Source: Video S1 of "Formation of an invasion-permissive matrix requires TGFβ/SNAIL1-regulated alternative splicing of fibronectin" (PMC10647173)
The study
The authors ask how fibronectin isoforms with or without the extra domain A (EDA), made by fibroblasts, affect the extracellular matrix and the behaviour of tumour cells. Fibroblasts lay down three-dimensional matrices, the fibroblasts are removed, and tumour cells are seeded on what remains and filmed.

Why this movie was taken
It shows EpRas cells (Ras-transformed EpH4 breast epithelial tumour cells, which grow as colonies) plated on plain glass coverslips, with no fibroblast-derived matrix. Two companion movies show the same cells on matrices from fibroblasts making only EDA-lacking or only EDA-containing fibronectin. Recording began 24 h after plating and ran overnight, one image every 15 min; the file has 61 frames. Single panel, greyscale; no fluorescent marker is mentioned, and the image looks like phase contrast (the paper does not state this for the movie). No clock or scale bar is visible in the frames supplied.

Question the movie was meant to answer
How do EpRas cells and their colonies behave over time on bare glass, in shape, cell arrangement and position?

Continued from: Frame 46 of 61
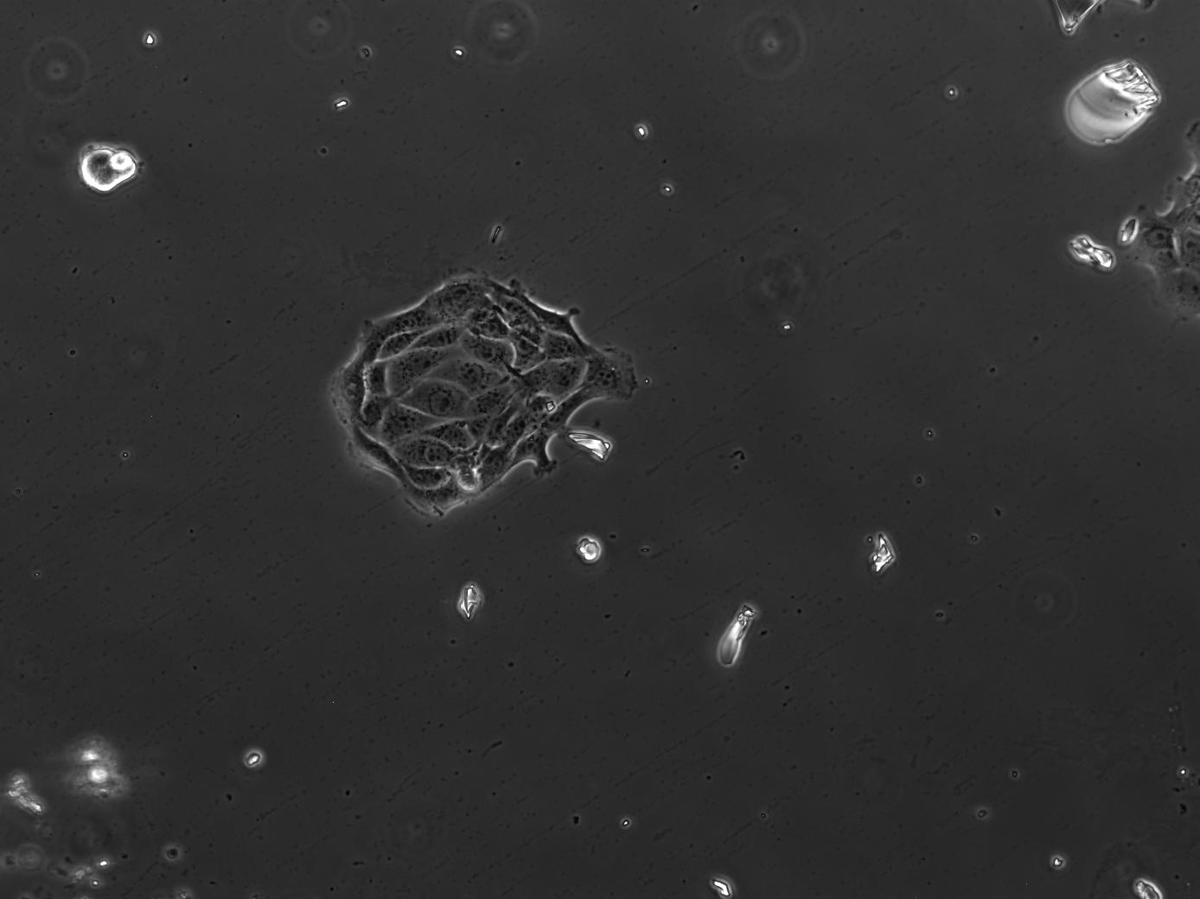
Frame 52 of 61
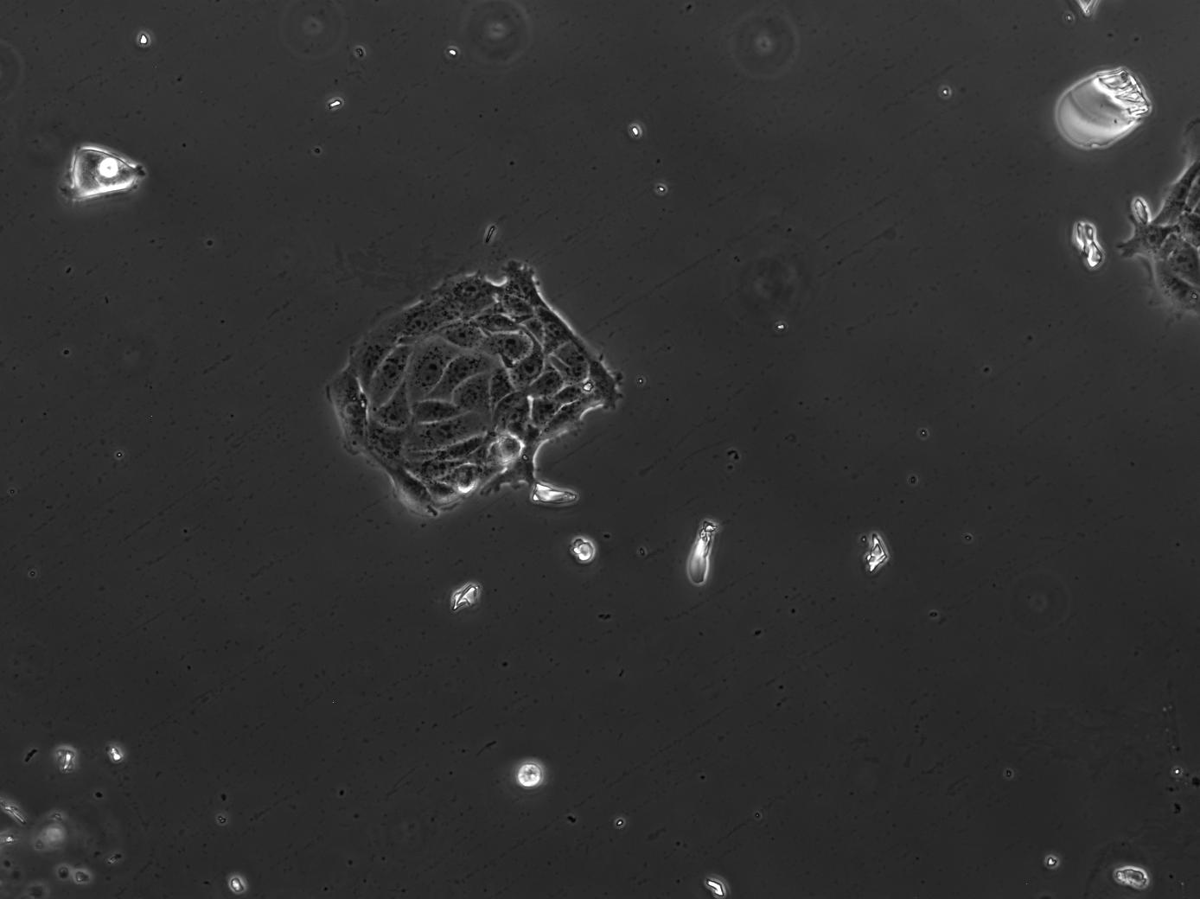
Two cells of the rounded colony have probably divided at nearly the same time, one deep inside and one on the lower rim. In the centre, a broad cell contracts and becomes a dark, round profile, and by 60 min two round bodies lie side by side; 15 min later they have flattened into adjoining cells. The rim cell thickens and brightens within 30 min, becomes a bright oval, then gives way to two small, round bodies side by side that afterward flatten and dim. The round body noted there earlier had faded first, so it is probably not the same event. By now, an interior cell near the foot has rounded up with a bright border; mitosis is possible, but no daughters are visible.

The core also shows a weak counterclockwise drift, of roughly 10 to 20° in 90 min, less uniform than the turning early in the recording. The margin becomes more angular: the foot narrows but keeps its hold as the rim beside it draws into a deeper concave arc, and the side tip's toothed lamella retracts. A protrusive upper corner re-forms above a long, straight edge, suggesting that tension has shifted to new adhesions. The colony still does not travel.

The isolated cell spreads into a three-cornered shape, revising my view that it could not spread effectively. The irregular colony's flank exchanges its smooth lamella for a pointed, branching protrusion.

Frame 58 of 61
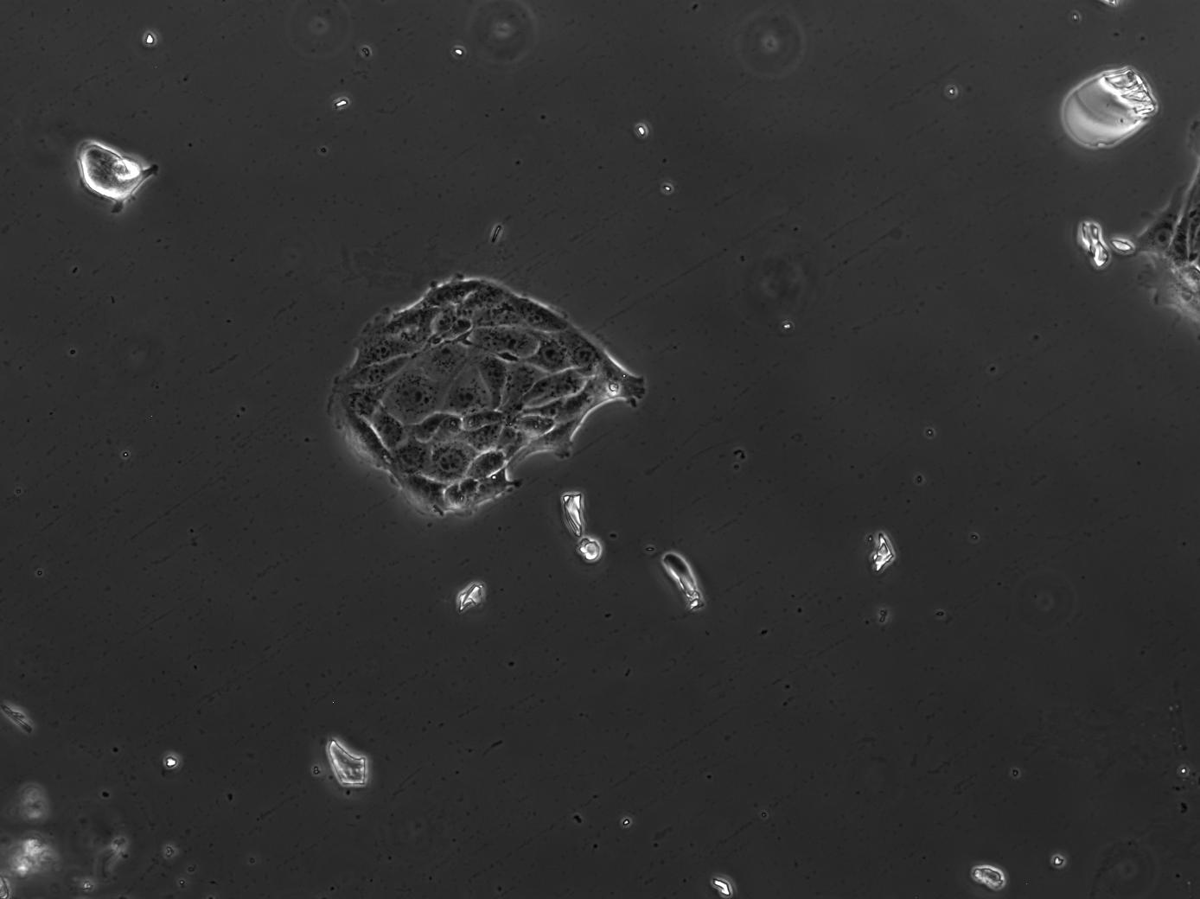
A cell on the irregular colony's visible flank very probably divides. It thickens into a bright spindle within 15 min, shortens to an oval, and by 45 min two bright, round bodies lie side by side; these then dim and flatten behind a new, ragged lamella, which replaces the branching protrusion. The division stays within the rim, as the earlier one on this colony did.

The rounded colony has resumed a clear counterclockwise rotation, about 20° in 90 min around the core and about 10° near the rim, roughly half its early pace or less. Its outline becomes smoother as it trades two old adhesions for wider attachment elsewhere. The upper corner withdraws within about an hour, leaving a domed rim. The foot thins to a fine process, and in the last 15 min the refractile body at its end swings away, so the process was probably gripping that body as well as, or instead of, the glass. Neighbouring rim cells fill much of the concave gap with a pointed lamella, while the side tip advances slightly with long cells aligned behind it. The sheet does not travel.

The two bright bodies near the lower rim dim and flatten into the epithelium without a resolved daughter pair, leaving mitosis of the interior cell unproven. The isolated cell loses its three-cornered spread and thickens, keeping short processes, so its spreading was reversible.

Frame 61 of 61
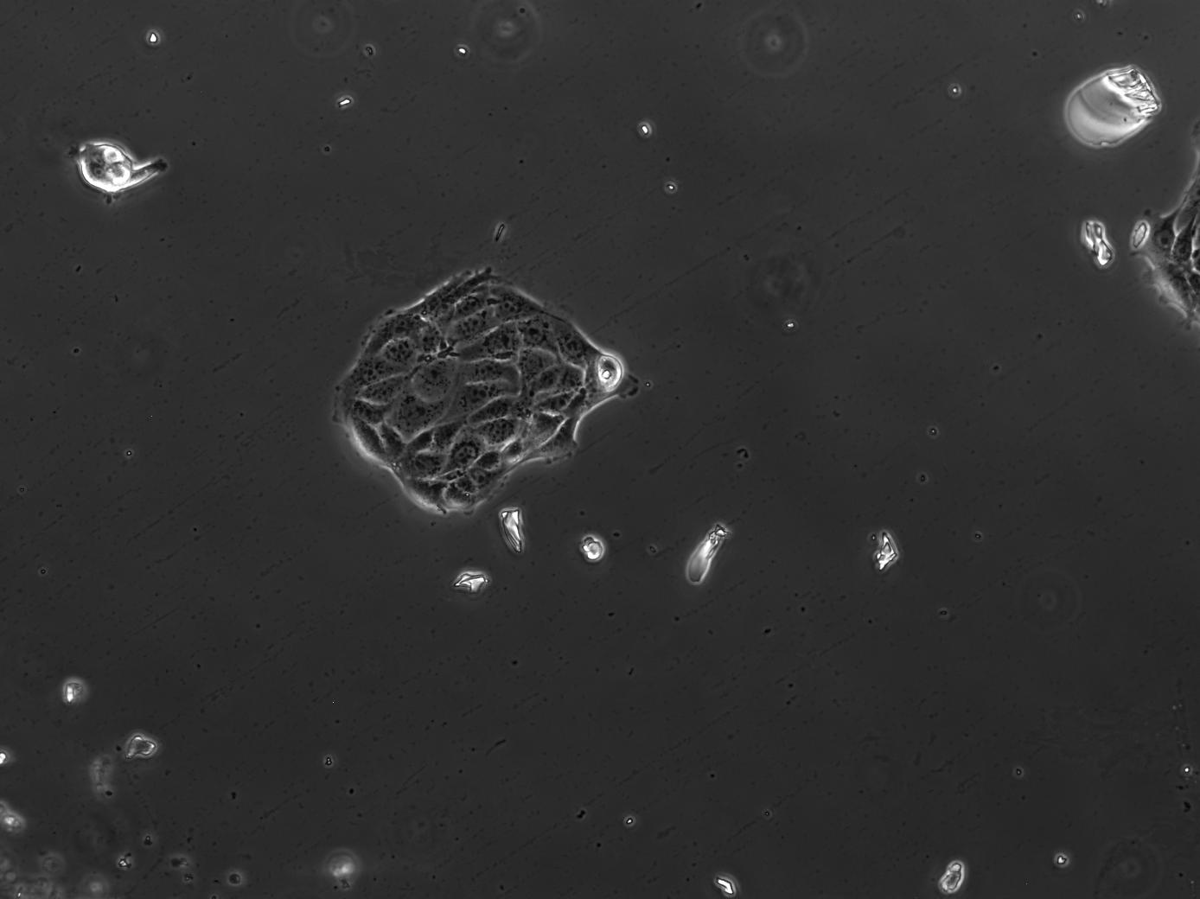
The side-tip cell of the rounded colony has probably begun mitotic rounding. It brightens along its upper edge for 30 min, then within 15 min becomes a bright oval as the tip draws back to a short stub. The taut edge below persists, so neighbours probably carry the load. Daughters, or death, lie beyond the recording. The bright speck there predates the rounding and is not evidence of division.

The sheet is still turning counterclockwise, by about 10 to 15° in 45 min, with the rim following almost as far as the tissue at half the radius. An interior cell near the lower flank rounds, then is replaced by a bright profile and a darker one that join small polygonal cells. This suggests division, though the pair is not cleanly resolved. Rim cells straighten the notch beside it, and a pointed upper corner re-forms.

The isolated cell pushes out a thicker process but stays compact. The irregular colony's visible lamella partly withdraws.

Overnight on glass, the rounded colony thus stayed cohesive and very probably proliferated. Its interior rotated counterclockwise for the first 6 h, stalled for about 5 h and then turned again more slowly, all without net travel. The irregular colony was mostly out of view, so its overall behaviour remains unknown.

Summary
EpRas cells on glass act as a cohesive, proliferating and rotating epithelium: cells hold neighbours while rim cells protrude, grip, pull and let go, probably through integrins and actomyosin. Over 15 h, the fully visible rounded colony changed shape without net travel relative to marks on the glass, yet its interior turned. For the first 6 h the core swept counterclockwise, by roughly 100 to 150° at a third to half of the radius but only about 30° near the rim. Rotation slowed from about 6 h, as a side-tip cell divided, was negligible until about 11 h, and resumed more slowly by the end. Marginal corners came and went: a one-cell side lobe was bridged by a neighbour by 5 h 30 min, and a lower foot let go by 14 h 15 min. Cells rounded and very probably divided within the sheet; the clearest pairs are at 3 h 15 min and 13 h 30 min (irregular colony) and at 6 h 15 min, 7 h 45 min, 9 h 15 min and 12 h 15 min (rounded colony, two together at the last). By 15 h the rounded colony covered roughly 40% more glass, so growth and spreading probably both contributed. The irregular colony also turned counterclockwise inside for its first hour, but left most of the field by about 4 h.

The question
On bare glass, EpRas cells stay in a compact sheet that turns in place. Interior cells circulate past a better-anchored rim, cells change shape, the outline shifts between rounded and angular, and the colony expands. No cell was seen to leave the rounded colony and migrate. The movie answers this clearly for one colony's shape, arrangement and position (frames 1, 10, 23, 40 and 61), supported by the rotation (frames 1–25 and 46–61) and division sequences (frames 12–15, 23–27, 30–34, 36–40 and 47–52). It cannot settle the irregular colony's overall behaviour. In the companion movies, EpRas cells on either matrix include elongated cells and long strands, unlike these round islands. With one fully visible colony on glass, the movie is a baseline and says nothing by itself about EDA.

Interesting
1. The core rotated, stalled and restarted. In T84 colonies growing without confinement, rotation also arises spontaneously, weakens with colony size and is almost absent in a less circular colony [PMC9943890]; this colony stalled as it grew and became angular. Here the core turned through a larger angle than the rim, whereas the T84 cluster turned like a disc, so rim anchorage may brake the sheet. Confidence: high for the rotation, low for the cause of the stall. Test: track nuclei in many colonies of different size and outline, and cut rim adhesions by laser.

2. The side-tip cell rounded and probably divided while its neighbour's taut edge persisted (frames 23–27), just as rotation slowed; similar rounding recurred at frame 61 with rotation continuing. Neighbours may carry load during mitosis. Confidence: moderate for the sequence, low for load transfer or any link to the braking. Test: image myosin, E-cadherin and chromatin with traction force microscopy, and cut the edge by laser.

3. An isolated, anchored body changed from lobed (frames 10 and 23) to briefly three-cornered (frame 52), then compact with a process (frame 61), while colony cells stayed flat. Neighbour contact may support spreading or survival; a damaged cell is an alternative. Confidence: low, one example. Test: compare single cells and colonies with viability dyes, fibronectin coating and E-cadherin blockade.

